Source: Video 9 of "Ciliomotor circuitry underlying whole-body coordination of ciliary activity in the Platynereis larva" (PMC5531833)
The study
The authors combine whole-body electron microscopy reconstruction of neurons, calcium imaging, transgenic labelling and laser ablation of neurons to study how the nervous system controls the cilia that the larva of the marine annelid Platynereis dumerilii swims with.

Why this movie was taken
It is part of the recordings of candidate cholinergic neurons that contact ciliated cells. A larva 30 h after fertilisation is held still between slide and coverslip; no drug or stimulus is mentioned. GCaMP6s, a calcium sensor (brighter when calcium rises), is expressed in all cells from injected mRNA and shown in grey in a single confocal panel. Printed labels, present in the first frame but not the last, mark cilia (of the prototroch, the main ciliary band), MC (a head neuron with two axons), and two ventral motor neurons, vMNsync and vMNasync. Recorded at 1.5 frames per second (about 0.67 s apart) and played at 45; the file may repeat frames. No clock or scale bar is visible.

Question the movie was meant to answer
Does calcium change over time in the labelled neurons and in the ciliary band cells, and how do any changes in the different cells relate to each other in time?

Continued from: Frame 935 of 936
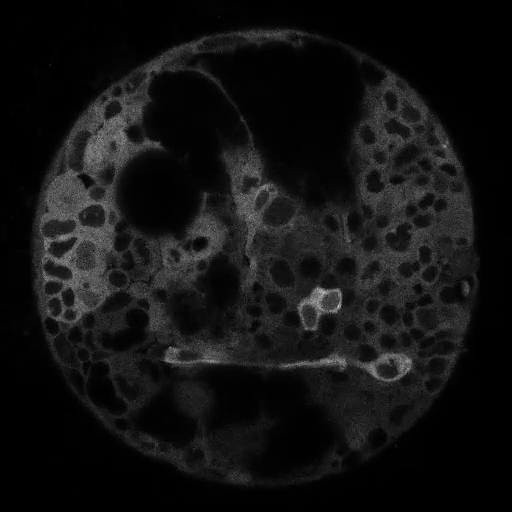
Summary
The larva alternates between ciliary arrest and probable swimming, with no stimulus given. MC calcium rises as the cilia stop: GCaMP6s fills both axons and then its soma, and a still fringe becomes visible around the body. When MC falls silent the fringe is lost, probably because beating cilia blur in the scan. vMNsync joins most MC bouts with a lag, while vMNasync dims during them and recovers afterwards.

If no frames are repeated, the recording lasts about 10.4 minutes. MC is active at the start and fires about twenty more bouts, with the stronger ones beginning near 56, 93, 148, 200, 213, 268, 328, 375, 421, 472 and 493 s. Arrests last from about a second to about 17 s, and the fringe is visible about a quarter of the time. Silences run from a few seconds to about 40 s. From 493 s MC stays active for some 17 s and the cilia are only partly arrested. The last bouts, near 524, 565 and 579 s, are weak. The larva ends with MC and vMNsync dark and vMNasync fairly bright. The rhythm therefore repeats but is irregular.

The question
The movie answers it clearly for the labelled neurons and only partly for the band. All three neurons change calcium repeatedly. The fringe appears with MC's axons and almost never without them. On average MC's soma reaches half its rise about 1.6 s after the axons, vMNsync about 3 s after, and vMNasync is half-way down at about the same time. Frame 229 shows MC active with vMNsync still dark; frames 457 and 935 show vMNasync bright with MC silent. The band region does respond, but weakly in this plane: a stretch of rim under the fringe rises by up to about a tenth and stays raised after restart, and a flat cell at the end of the fringe rises up to threefold with slow decay. Its identity is unknown, and its response fades over the recording. In another movie of this study, of a 72 h larva, prototroch calcium swings several-fold, so a stronger band signal may lie outside this plane. Timing alone does not prove that MC causes arrest, but in published work ablating MC abolished the rhythmic closures of the prototroch (PMC7017327).

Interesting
1. MC's axons brighten before its soma in nearly every bout (for example frames 145 and 635), and arrest follows axonal signal more closely. Spikes may start in the axons, or thin processes may simply load calcium faster. I am fairly sure of the order, not of the cause. Voltage imaging with fast scanning, and ablating one axon, would test it.

2. vMNasync can fall without vMNsync. In frames 537–573 a short MC bout barely lit vMNsync, yet vMNasync lost about 40% of its signal, and by frame 229 it had already dimmed while vMNsync was dark. It can also wane before MC fires (frames 621–633). MC, or an input shared with it, is therefore a better candidate for the brake than vMNsync, together with a rhythm of vMNasync's own. vMNsync's recruitment varies even among short bouts, so bout length alone does not set it. Confidence is moderate. Ablating MC or vMNsync while imaging vMNasync would separate these ideas.

3. The flat surface cell and the rim under the fringe brighten with or after MC bouts and stay bright after the cilia restart. If they are ciliated band cells, calcium outlasts arrest, through slow clearance or a slow sensor; if not, they may be cover cells or another target of the circuit. Confidence is low for identity, fair for timing. Matching them to the EM reconstruction and imaging them during MC ablation would decide.

